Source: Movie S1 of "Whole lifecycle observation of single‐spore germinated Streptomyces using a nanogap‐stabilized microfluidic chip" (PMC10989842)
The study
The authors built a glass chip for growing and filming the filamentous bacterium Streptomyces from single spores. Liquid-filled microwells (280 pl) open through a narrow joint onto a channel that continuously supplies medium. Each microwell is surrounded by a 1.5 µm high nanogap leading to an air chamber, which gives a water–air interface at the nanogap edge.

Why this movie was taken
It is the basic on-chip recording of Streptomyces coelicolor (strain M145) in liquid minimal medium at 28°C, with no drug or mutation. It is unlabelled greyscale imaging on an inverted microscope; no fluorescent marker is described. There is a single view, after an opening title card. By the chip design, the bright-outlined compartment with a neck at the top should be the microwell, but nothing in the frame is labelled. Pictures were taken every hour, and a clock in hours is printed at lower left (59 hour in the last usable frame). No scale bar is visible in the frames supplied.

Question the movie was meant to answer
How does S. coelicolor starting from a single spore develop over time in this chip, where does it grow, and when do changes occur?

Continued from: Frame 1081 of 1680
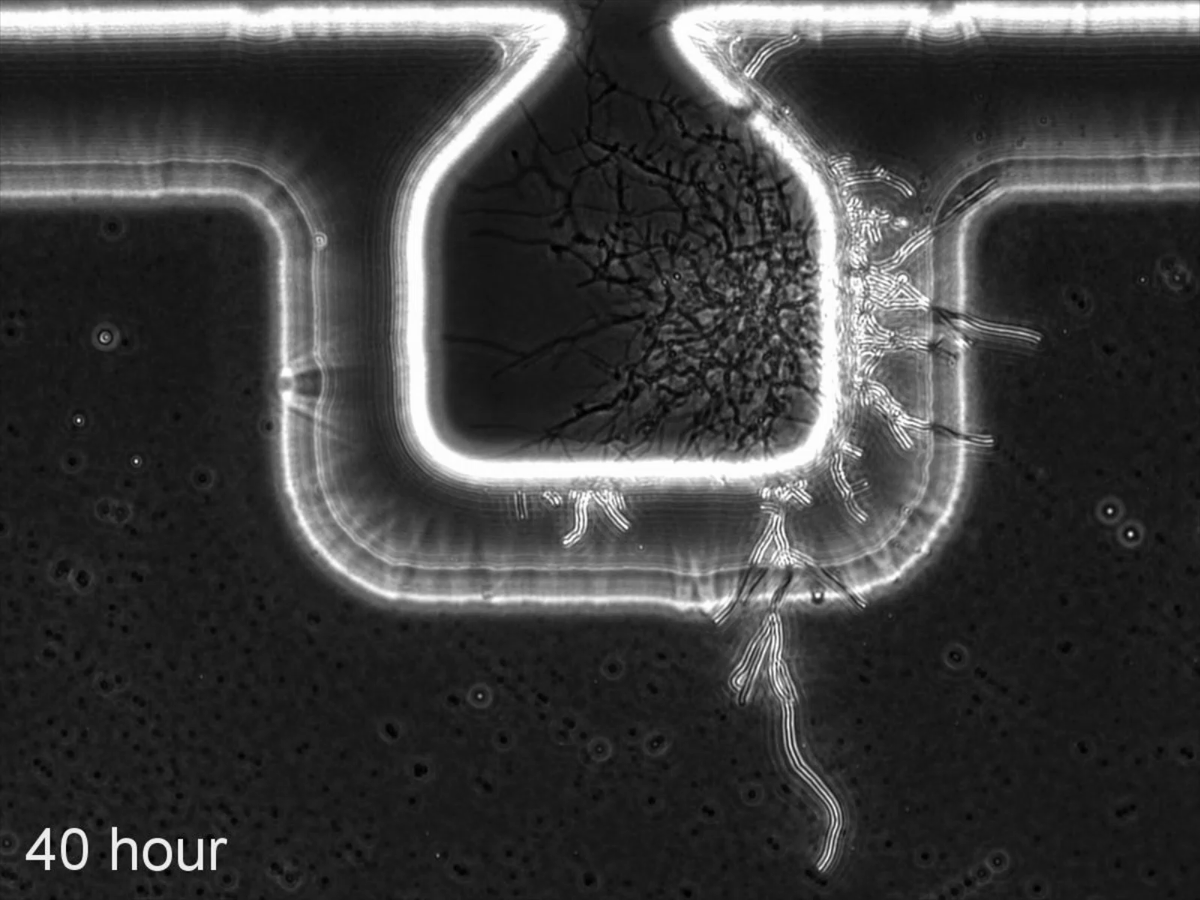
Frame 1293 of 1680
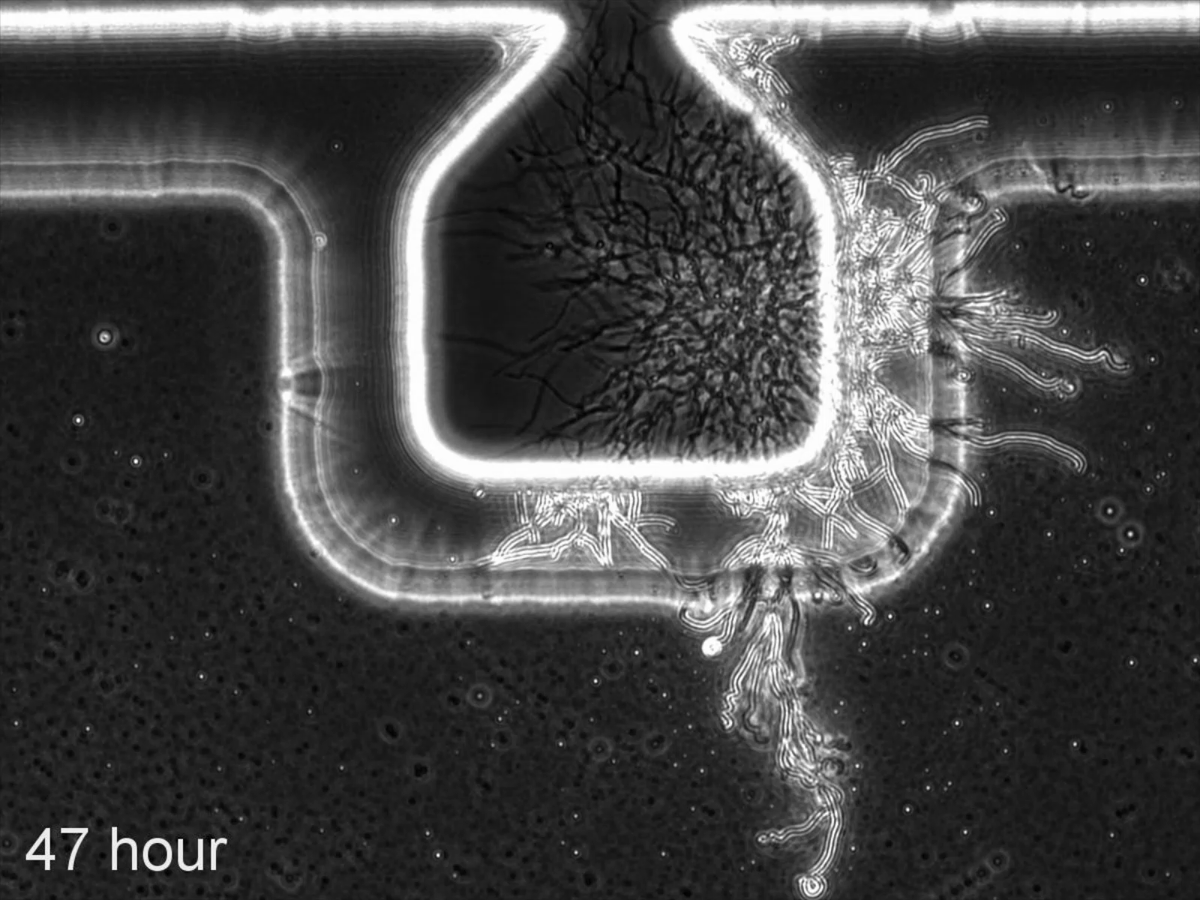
The mycelium outside the well is shifting from outward extension to infilling. The leading hypha curls at its end and reaches its present position by 42 hours, then hardly advances, while branches thicken the bundle behind it. Several hyphae that crossed beside the side wall also slow sharply after about 43 hours, so the steady advance of the previous interval was temporary.

Many stalled ends hook or finish in a ring; one becomes a bright round body at 43 to 44 hours and then persists. These tips may be curling or turning out of the focal plane, so some could still be growing upward. Aerial hyphae of this species often coil before sporulating, but an exuded droplet or stressed tip remains possible, and no spore chains are resolved.

The stalled leader is not spent: at 43 hours it starts a side branch close to its curled end, and that branch lengthens until about 47. Supply therefore still reaches so far out, and the arrest is probably local to the tip rather than a simple effect of distance from medium.

Nearer the well, hyphae keep branching until the side-wall gap is crowded, and the closed-end tuft spreads along and across its gap. Inside, the network thickens, but space beside the opposite wall remains sparse.

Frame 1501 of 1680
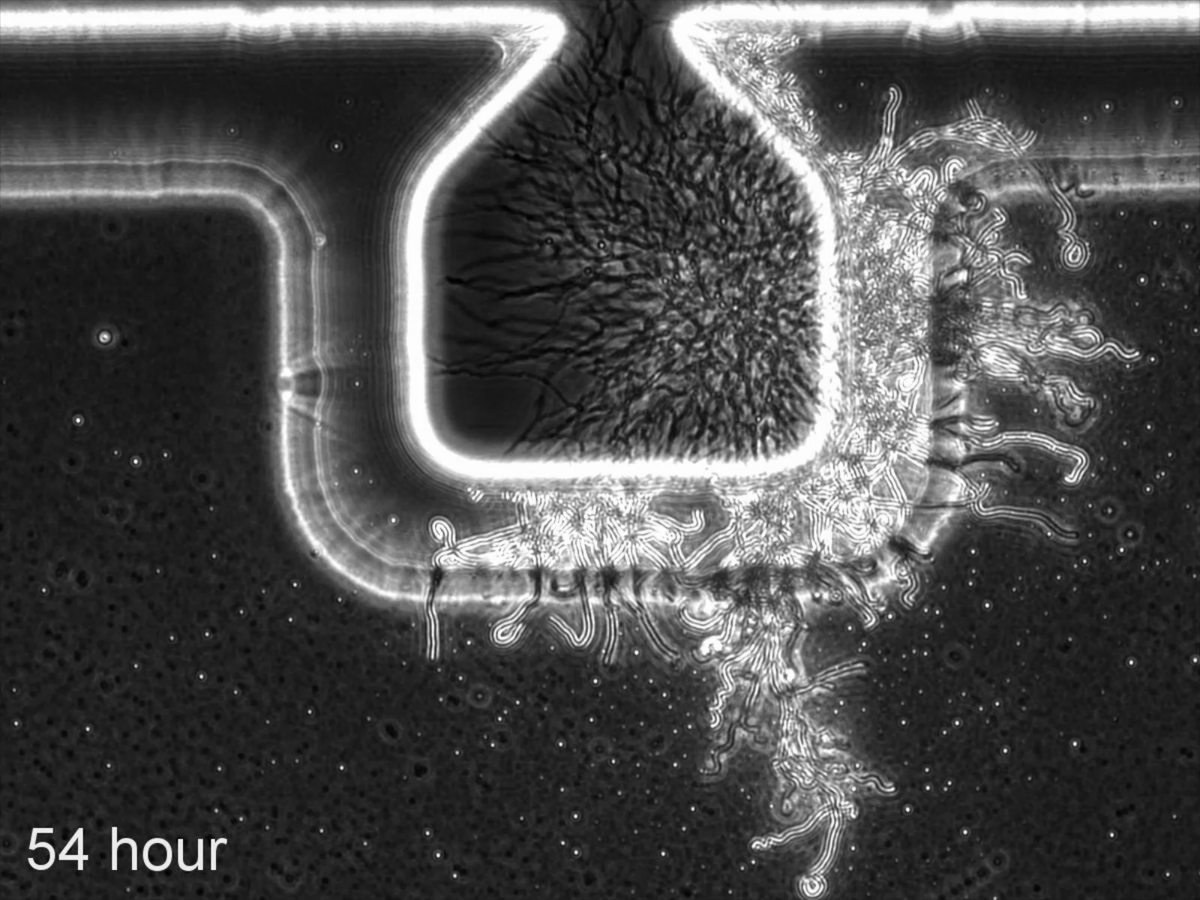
The mycelium keeps extending and branching outside the well, as a second wave of exits replaces the stalled first one. The closed-end tuft spreads along its gap, its hyphae reach the outer boundary by 49 to 50 hours, and a row of separate tips stands beyond it by 54. Beside the side wall, branching packs the gap almost solid. The old leading tip has not moved since 42 hours, yet new branches keep thickening the bundle behind it, so that hypha's supply is not cut off.

Several newly emerged hyphae already bend into hairpins, and others hook inside the shallow gap, where there is little room to rise. This weakens my link between hooking and aerial coiling; growth steered by surfaces or a thin water film is likelier. No spore chains are visible, so these hyphae lie on the air side without showing that they have begun reproductive development.

Inside, more spokes reach the opposite wall and hyphae crowd the neck. No hypha is resolved in the gap behind that opposite wall, although the first one touched it some twenty-four hours earlier. Exit on the founder's side came after about ten hours of contact beneath a dense network, so local crowding, or something that comes with it, probably matters as well as contact.

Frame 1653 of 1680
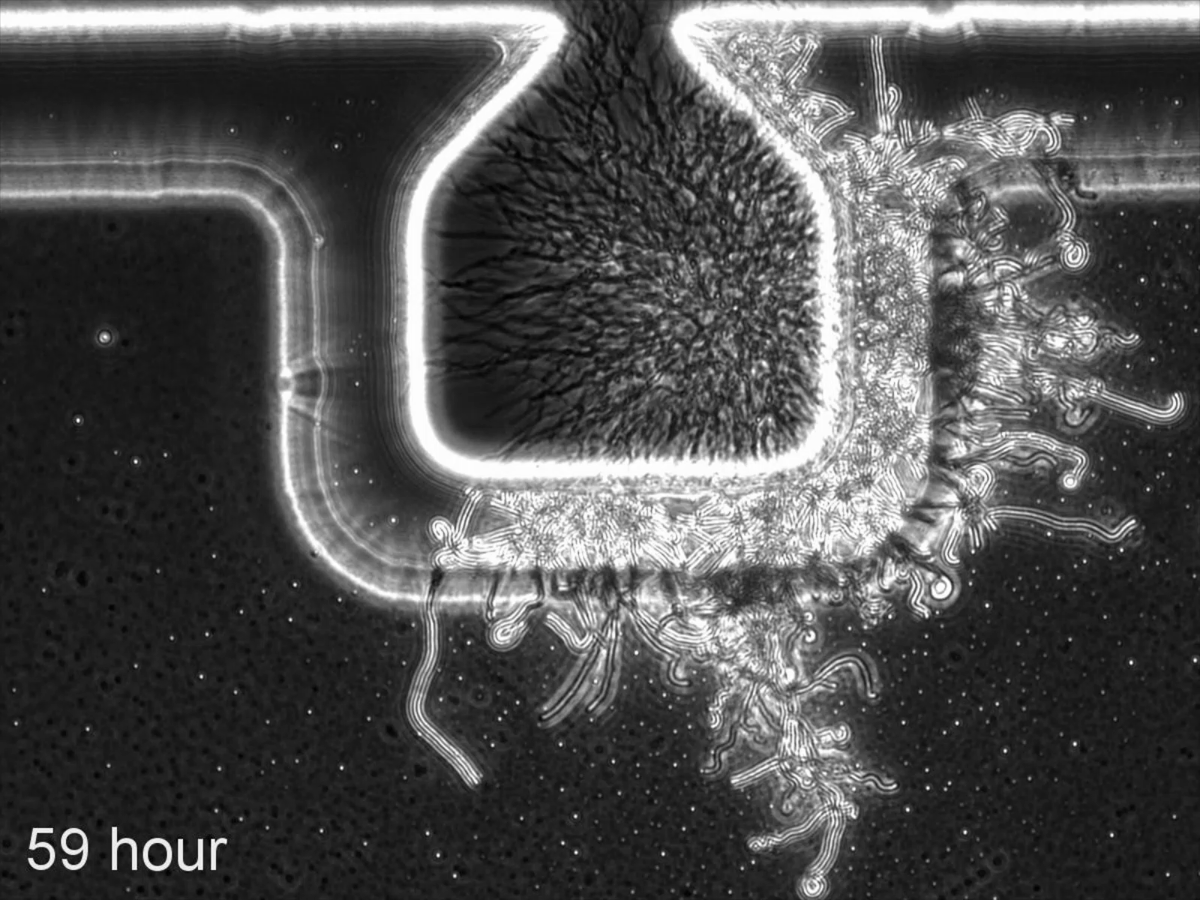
The mycelium is still extending and branching at 59 hours, and its growth outside the well is split between packing and exploring. Branching fills the closed-end gap almost solid, partly through rosettes of short hyphae, and a similar burst radiates just beyond the outer boundary near the corner.

Meanwhile a lone hypha from the far edge of that gap extends without visible branches at roughly a thirteenth of the well's width per hour, close to the first leader's pace. A straight strand appearing beside the side wall around 56 hours outreaches the older tips there, then hooks by 59.

The first leader and the looped tip remain stalled while these newer tips advance, so distance from medium alone does not explain arrest; tip history or local water probably matters too.

Inside, hyphae crowd toward the sloping wall on the far side of the neck, and more spokes reach the straight wall below it. No hypha is resolved in the gap behind either, but the outer edge of the sloping wall has grown rougher since about 54 hours, much as the founder's wall did before its first exits. Hyphae may therefore be starting to enter there, late and where they are dense. No spore chains are resolved, so sporulation is not shown within this recording.

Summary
*Streptomyces coelicolor* builds a mycelium by extending hyphae at their tips and founding new tips as branches. In other work, DivIVA directs this polar wall growth (PMC3297577). Here one spore beside the side wall was still a point at 8 hours, carried a germ-tube stub at 9, was a short filament by 12 and began to branch by 14. It was a small mycelium by 21 hours and a crossing network by 25, with total hypha rising about threefold in those four hours. Nearly straight leading hyphae crossed open liquid around 26.

Hyphae emerged into the nanogap from 27 to 29 hours, beside walls they had already reached. The leading outer hypha passed the outer boundary by 33, advanced steadily at roughly a twelfth of the well's width per hour, branched behind its tip and stalled at about 42. Other tips slowed or curled, while branching packed the gap and new hyphae kept leaving until 59 hours. Inside, the network thickened and spread into the neck. The liquid-grown mycelium probably fed the outer growth, but no nutrient flow was measured.

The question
The movie answers this partly. Timing and place of growth are clear: germination (by frame 301), branching (513), spread through the well (633 to 661), exit (873), outer extension (1081), then infilling and further exits (1293 to 1653). Hyphae grew toward medium, closed end and side walls, with no strong early bias toward medium or air. Exits followed wall contact by about four to ten hours on the founder's side and at the closed end, but not at the opposite wall.

The identity of the outer hyphae is not settled. The authors' companion movie calls similar hyphae beyond the gap aerial, and position on the air side fits that, but no spore chains or rising hyphae are resolved. Hourly images of one lineage place outgrowth between 8 and 9 hours; they cannot show swelling or variation between spores.

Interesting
1. Exit may need crowding as well as contact. The first hypha reached the opposite wall at about 30 hours, yet no hypha is resolved in the gap behind it at 59. Only late, where hyphae had become dense, did the outer edge of the sloping wall there roughen, as the founder's wall did before exit. Collective pushing or local signals could help; simple delay remains possible. Confidence is moderate. Vary founder position and gap height, and image longer.

2. Outer tips have different fates. The first leader stalled and curled but still sprouted a branch beside its stalled end, while a later lone hypha advanced at nearly its early speed. Tip age or local water might decide. Stalling is clear, its cause is not. Follow DivIVA-GFP and a viability dye at controlled humidity.

3. Looped ends may reflect steering along surfaces or an early aerial program. Hairpins inside the shallow gap favour steering, with low to moderate confidence. Compare *bld* and *whi* mutants, add FtsZ or chaplin-promoter reporters, and take depth stacks.

